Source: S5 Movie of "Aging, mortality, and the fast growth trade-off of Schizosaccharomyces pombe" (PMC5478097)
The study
The authors grow fission yeast (Schizosaccharomyces pombe) in a microfluidic device with narrow dead-end observation channels and constantly flowing fresh medium. They follow the old-pole cell at the end of each channel for many generations, and ask whether such lineages age and how protein aggregates relate to growth, division and death.

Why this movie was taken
To follow an artificially introduced aggregating protein. Strain HN0060 expresses a truncated form of μNS, an aggregation-prone orthoreovirus protein, tagged with mNeonGreen (green; bright foci are μNS aggregates). mCherry (magenta) shows the cells. Rich YE medium, 32°C, no stress treatment described. Single merged view of parallel channels, each holding a column of cells; the aligned lower ends appear to be the closed ends, but no label says so. Imaged every 5 min; the movie should use every second image (10 min per frame). Printed clock runs from 0 to 5980 min. Scale bar 10 µm.

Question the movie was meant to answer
Where and when do μNS foci appear in the cells, how do they change over time and at cell division, and how do the cells carrying or lacking them behave?

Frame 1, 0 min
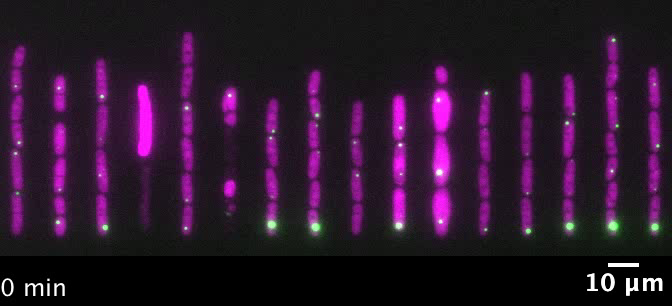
Each channel holds a lineage of fission yeast, rod-shaped cells that grow at their tips and divide across the middle. Each daughter therefore inherits one old pole and one new pole made at the septum. If the aligned lower ends are the closed ends, the cell there keeps the same old pole generation after generation, while its sisters are pushed toward the flowing medium. Truncated μNS self-assembles, and mNeonGreen reports where it condenses. A compact aggregate cannot be split evenly by a septum, so one daughter should receive it whole. The experiment asks whether such a load builds up in old-pole cells and whether it costs them growth or survival.

Aggregation is already under way. Many closed-end cells carry one large μNS focus near the terminal pole, whereas cells farther out mostly hold small foci, often near their ends, or none visible. That fits retention at the old pole, but one frame cannot show inheritance. Load also varies, since a few closed-end cells lack an obvious focus.

Most columns are regular, septated rods. Exceptions are a long, mCherry-bright cell beside a faint remnant, probably a lysed cell; a column of shrunken pieces; and a column of unusually wide cells, possibly diploid. None of these has an obvious link to aggregate size yet.

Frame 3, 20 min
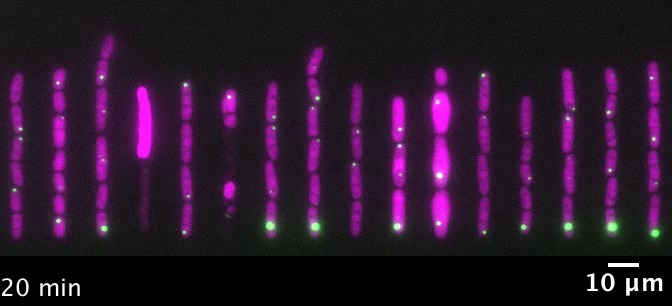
The growing lineages elongate and divide while their terminal cells keep their μNS loads. Columns are pushed outward and several lose cells only from their outer ends, including some with foci. This supports the aligned ends being closed, and shows that outer cells, with or without aggregates, leave the record.

In the second lineage, the outermost septated cell separates, and its visible focus stays entirely in the outer daughter. This is direct evidence of one-sided inheritance, expected of a compact aggregate that a mid-cell septum leaves on one side. The large terminal foci show no clear growth in 20 min.

Not every lineage is growing. The wide cells, the mCherry-bright column beside them and the long bright cell barely change length, while healthy columns extend enough to notice. These cells are probably arrested or dying, so width need not mean diploidy. Aggregate load alone does not explain it: one non-growing column carries a large terminal focus, but other columns with equally large terminal foci keep extending.

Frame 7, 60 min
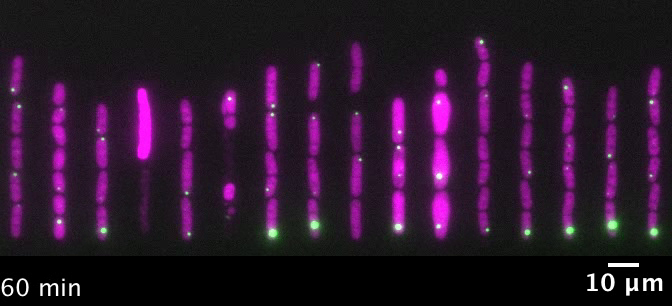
The dividing lineages complete several septations, and each visible large μNS focus goes whole to one daughter. In the third lineage from the last, two neighbouring outer cells divide within about 10 min, and each focus stays at the cell end away from the new septum, leaving sisters without a bright focus. In the last lineage, however, two foci lie close to the new septum yet still end up on one side. Old-pole residence is therefore not required for one-sided inheritance, which probably follows from where a bulky, slowly moving particle lies when the septum forms.

The large terminal foci persist without clear enlargement. Two shift about 1–2 µm toward the closed end and remain there, so they are probably confined rather than rigidly anchored. Cells bearing them still elongate, while outer focus-bearing cells wash out.

The wide, mCherry-bright and shrunken cells remain unchanged for another 40 min, strengthening the case for arrest or death.

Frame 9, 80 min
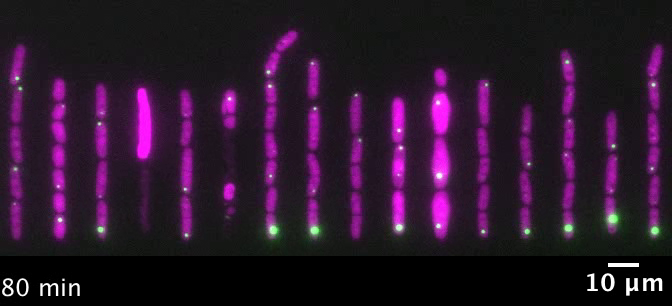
The lineages carrying the largest μNS loads at the closed end are still growing, so these aggregates impose no obvious growth arrest. The seventh lineage lengthens so much that its outer cells bend into the open medium, and the third-from-last also extends markedly, while both keep a bright terminal focus. Because a column's length sums the growth of all its members, a mild slowing of the aggregate-bearing cell itself could still go unnoticed.

Growth also drives cells out of the record. The ninth and twelfth lineages and two near the end lose outer cells; some carried a focus and others had none visible, so loss follows position rather than load.

In the second-to-last lineage, the large terminal focus shifts about 2 µm away from the closed end. The outer boundary of its cell moves outward too, so the whole cell may be displaced, or growing at its closed-end pole, rather than the aggregate travelling through the cytoplasm.

The wide, mCherry-bright and shrunken cells remain inert.

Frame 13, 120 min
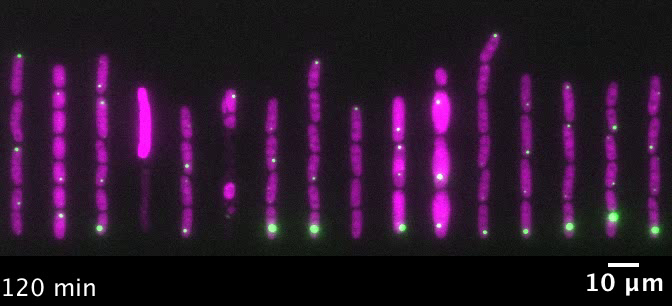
The lineages with the heaviest closed-end μNS loads keep pace with lightly loaded ones. Between losses of outer cells, columns with a bright terminal focus (the third-from-last, second-to-last and last) lengthen by about a fifth in 30 min. The twelfth, whose terminal focus is small, gains no more than that. This argues against a strong growth cost, though column length still averages over all its members.

The second lineage is the one falling behind. It gains only about 15% in 90 min, its cells are short and plump, and their mCherry, already above that of other growing lineages, is rising. Its terminal focus is modest, so this early decline does not follow the heaviest load.

Division keeps aggregates on one side. In the fifth lineage the focus stays with the inner daughter, and in the eighth with the outer one, each time at the end away from the new septum. Fifth, seventh, eighth and ninth lineages then lose outer cells.

The second-to-last lineage's big focus now lies about 7 µm from the closed end, with cytoplasm extending beyond it. Its cell has probably grown at that pole, so the next septum could form on either side of the aggregate. The arrested columns stay inert.

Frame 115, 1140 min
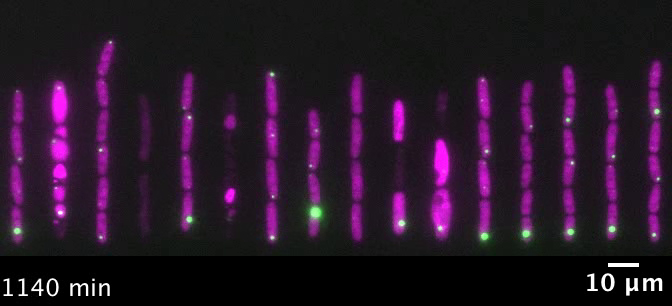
Over about 17 hours, old-pole lineages repeatedly build up μNS and then hand it outward. All of the third, seventh, fourteenth, fifteenth and sixteenth closed-end cells lost the large aggregates they started with, which left in outer cells between about 460 and 1050 min. The fourteenth and fifteenth have since built large terminal foci again. Meanwhile the first, fifth and twelfth, which held little or nothing, and the thirteenth, which held a moderate focus, enlarged steadily across many divisions without obvious jumps. That favours continued recruitment of diffuse or unseen material over fusion of a few big particles.

The seventh lineage shows how load leaves. Its aggregate creeps inward from the pole until, near 670 min, a septum forms just outside it. In the next cycle the cell lengthens on the closed-end side while the aggregate stays about 2 µm from that septum, so the following division puts it in the outer daughter, which washes out after 1040 min. Growth at the old pole would produce this. The eighth lineage is in the same phase, its aggregate having moved from about 3–4 to 8 µm from the closed end.

Death does not track load. The second lineage, with only modest foci, stopped lengthening by about 500 min and has become swollen, mCherry-bright and fragmented. The long bright cell is a ghost, and parts of the tenth and eleventh have lost mCherry, as expected of lysis.

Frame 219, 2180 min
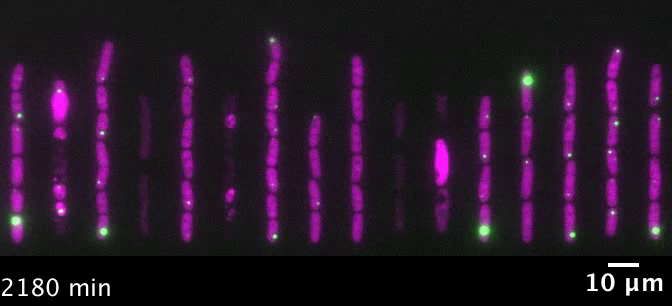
The dividing lineages keep building large μNS aggregates and then shedding them outward. The third and sixteenth closed-end cells went from small foci to large ones, and the twelfth's is brighter, whereas the fifth, eighth, thirteenth and fifteenth have lost their large terminal loads. The fourteenth shed one too, near 1740 min, and is already rebuilding. The fifteenth's carrier divides around 2120–2140 min, the aggregate stays in the outer daughter, and that cell washes out by 2160. This supports old-pole growth eventually putting an aggregate on the outer side of a septum.

The thirteenth lineage offers a direct cost test. Its giant-bearing cell divides near 2100 min, and over 80 min it and its aggregate-free sister lengthen similarly, from about 8 to 13 µm. One pair cannot exclude a subtle cost.

The first lineage is beginning to falter. Its terminal cell, whose large focus has moved to about 6 µm from the closed end, lengthens only from about 6 to 9 µm in the 120 min after its last division, instead of nearly doubling. The column's mCherry is rising as well. Heavy load and decline coincide here, but cells farther out with only small foci brighten too. The already compromised second, tenth and eleventh lose more mCherry, consistent with continuing lysis.

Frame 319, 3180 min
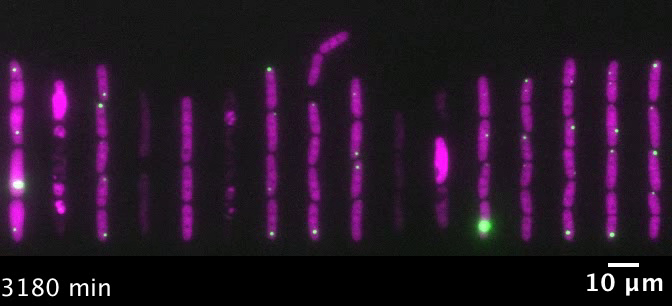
Heavy μNS load now coincides with one lineage's failure, without clearly causing it. In the first lineage the whole column brightened in mCherry soon after 2180 min. The last division of its closed-end cell, about 2320 min, came late and left the large aggregate in the outer daughter, now the swollen second cell. The column then slowed to about 2% lengthening over the last 120 min and no longer loses cells. The closed-end cell holds only a small focus, but it was part of the aggregate-bearing cell until that late division, so it is no independent control. The outer cells, born earlier with small foci, failed too, so a shared inherited defect or local channel conditions remain possible alongside toxicity.

The twelfth lineage is the counterexample. Its terminal aggregate has become the largest in view and fills the cell width, yet that cell has divided about every 117 min since 2180, against 119 min for the ninth's focus-poor terminal cell. Here the comparison is of the terminal cells themselves, not of column averages.

The third, fourteenth and sixteenth closed-end cells have again passed large loads outward, leaving the channels between about 2580 and 3030 min. The fifth lineage keeps growing with no visible focus, so neither carrying nor lacking aggregates determines proliferation.

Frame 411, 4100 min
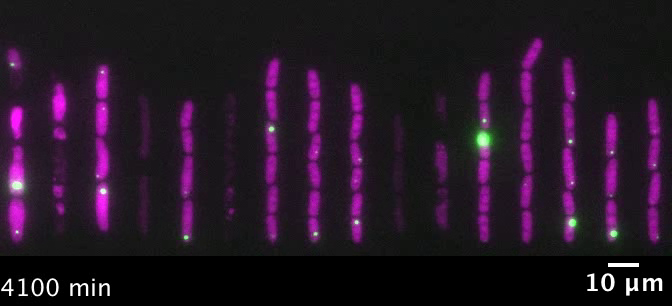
The twelfth lineage has now shed its giant μNS aggregate from the closed-end cell and keeps proliferating. The aggregate stayed in the terminal cell through many divisions until about 3850 min. It then remained 2–3 µm inside the outer septum while the cell lengthened on its closed-end side, and it passed to the outer daughter near 3970 min. The carrier rides from about 14 to 32 µm from the closed end between 3980 and 4100 min. It elongates to roughly 14 µm and divides after 4080 min, with the aggregate staying in the outer daughter. Even a load filling the cell width therefore does not block growth or septation.

Accumulation restarts elsewhere. The fourteenth and fifteenth terminal cells have gained large foci, and the fourteenth's shifts from about 2 to 5 µm from the closed end, probably because growth at the old pole is placing it for outward inheritance.

Decline again fits load poorly. From about 3500 min the third lineage brightens in mCherry along the whole column. Its terminal cell, carrying only a moderate focus, takes about 400 min to grow from 6 to 15 µm without dividing, where a healthy cell needs about two hours to double. Outer cells of the arrested first lineage have shrunk or faded, and the eleventh's bright cell has lost most mCherry, consistent with lysis.

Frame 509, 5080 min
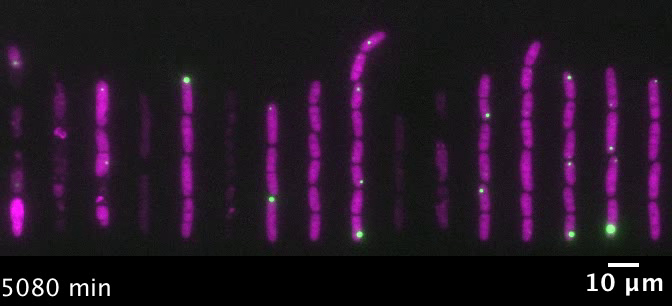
Large μNS aggregates keep cycling through the dividing lineages without an obvious growth cost. The fifteenth terminal aggregate has become the largest in view, yet this column lengthens by roughly 40% from 5020 to 5080 min. The terminal cells themselves agree: since about 4100 min the fifteenth's has divided about every 110 min, the ninth's, which built a large focus from nothing, every 124 min, and the focus-free thirteenth's every 129 min.

Shedding continues too. The fourteenth's large aggregate left the channel near 4440 min, and a new one is forming. The fifth lineage's former terminal cell held a focus; now its inner cells have none visible, while a bright focus rides from about 24 to 52 µm from the closed end over the last 120 min. The seventh's moves from about 6 to 13 µm and now sits at the border with the next cell, as expected if growth on the closed-end side displaces it.

The third lineage has stopped growing. Around 4650 min its aggregate-bearing cell abruptly lost mCherry, leaving the focus briefly visible in the ghost before it faded, and the remaining inner cells have shrunk. Its decline thus followed a moderate load. In the first, the aggregate-bearing second cell has lost mCherry and its bright focus, consistent with lysis, while its swollen, nearly focus-free terminal cell remains bright.

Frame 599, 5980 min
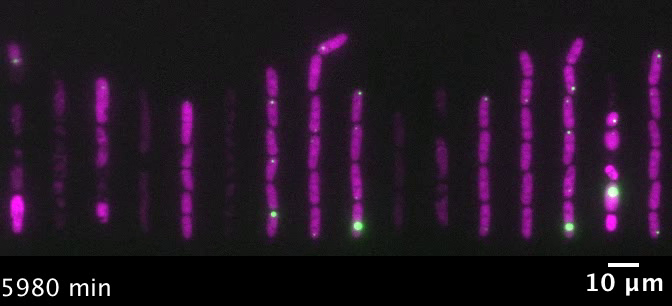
The fifteenth lineage, which carried the largest μNS aggregate at 5080 min and was then growing fast, has collapsed. From about 5450 min its aggregate moved off the pole and its cells divided at shorter lengths. The terminal cell then took about 300 min to lengthen from 6 to 12 µm, and the column brightened in mCherry, became misshapen and stopped. Only near 5820 min did a septum split the terminal cell from the aggregate, so that focus-free cell had been part of the carrier as the lineage failed. Outer cells with small or no visible foci failed as well: two had lost mCherry by 5830 min, and the outermost lost it within 10 min, by 5940, leaving a faint ghost as expected of lysis. With the first lineage, this is a second failure under heavy load. Toxicity is possible, but a defect inherited by the whole family would also explain it.

The ninth lineage argues against load being sufficient. Its terminal focus is now very large, yet the cell holding it has divided about every 110 min since 5000, like the fifth's focus-free terminal cell, and its column still lengthens by about a quarter from 5920 to 5950 min.

The seventh lineage's terminal focus moves from about 2–3 to 7 µm from the closed end, probably restarting the outward route, while the fourteenth's large focus stays terminal.

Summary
Fission yeast at the closed end of each channel keep their old pole while they grow, divide and push sisters outward into the flow. In these cells μNS condenses into compact foci that pass whole to one daughter, probably because a large, slow particle lies on one side when the septum forms (seen by 20–60 min). A terminal focus then enlarges almost linearly over hundreds to thousands of minutes, through many divisions, until it drifts off the pole and leaves in an outer daughter. At least twenty substantial foci left this way, as in the seventh lineage (gone by 1050 min), the fifteenth (2120–2160) and the twelfth (3970–4100). Most lineages then began accumulating again.

Four lineages were already inert at the start. Of the twelve growing ones, four failed: the second was slow from the start and stopped by about 500 min, the first slowed from about 2060, the third from about 3500 and the fifteenth from about 5450. The first and fifteenth carried heavy loads, while the second and third had modest or moderate ones. Eight lineages still looked healthy at the end.

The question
Largely answered. Foci occur in many cells, and the largest are mostly at closed-end poles (0, 80 and 1140 min). They persist, enlarge over many generations, and go to one daughter at division (20, 60 and 2120–2140 min). Before any decline, terminal cells divide about every 120 min whether they carry no visible focus (122 min, 178 cycles) or a heavy one. The twelfth averaged 117 min while its giant grew (2000–3850) and 119 min after losing it. The 17 most heavily loaded cycles averaged 129 min, about two standard errors longer, so a cost of several per cent is not excluded. Cycle time was also unchanged from the first to the last 1000 min, matching independent reports that fission yeast lineages die without slowing first [PMC5332158].

Aggregates are neither required for failure nor immediately lethal. In the study's S4 movie, a strain without μNS and filmed for as long, about 12 of 30 initially growing closed-end lineages failed, comparable with 4 of 12 here. Twelve lineages are still too few to exclude a modest effect of load on death.

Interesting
1. Old-pole growth may act as a clearance route, letting an old-pole lineage unload its aggregate. In the final cycle before departure, in six lineages examined, the aggregate stays roughly 2–3 µm from the outer septum while the cell lengthens between it and the closed end. After division fission yeast does grow first at the old end [PMC5332158], and endogenous aggregates rarely cross from one side of the nucleus to the other within a cycle [PMC4061010]. What first carries the aggregate past mid-cell is unknown. Pulse-labelling the cell wall would show whether new wall forms behind it, and suppressing old-end growth should prolong retention.

2. Arrested cells remain mCherry-bright for very long periods, then lyse separately. In the eleventh lineage, the kymograph shows one cell losing signal abruptly near 1030 min and its inner neighbour near 3880. Growth arrest and membrane failure are probably distinct steps. I am confident of the timing, less so of the cause. A membrane-exclusion dye and an ATP reporter could show when viability ends.

3. Neighbouring relatives fail together, including outer cells with little aggregate (first lineage, after 2180 min; fifteenth, by 5980). The S3 movie, from another strain in wider channels, shows one ancestor's progeny dying while cells beside them keep growing, so an inherited defect now looks likelier than a blocked channel and does not require μNS. Here it may still have arisen in an aggregate-bearing mother. Tracking pedigrees and regrowing recovered cells would test this.

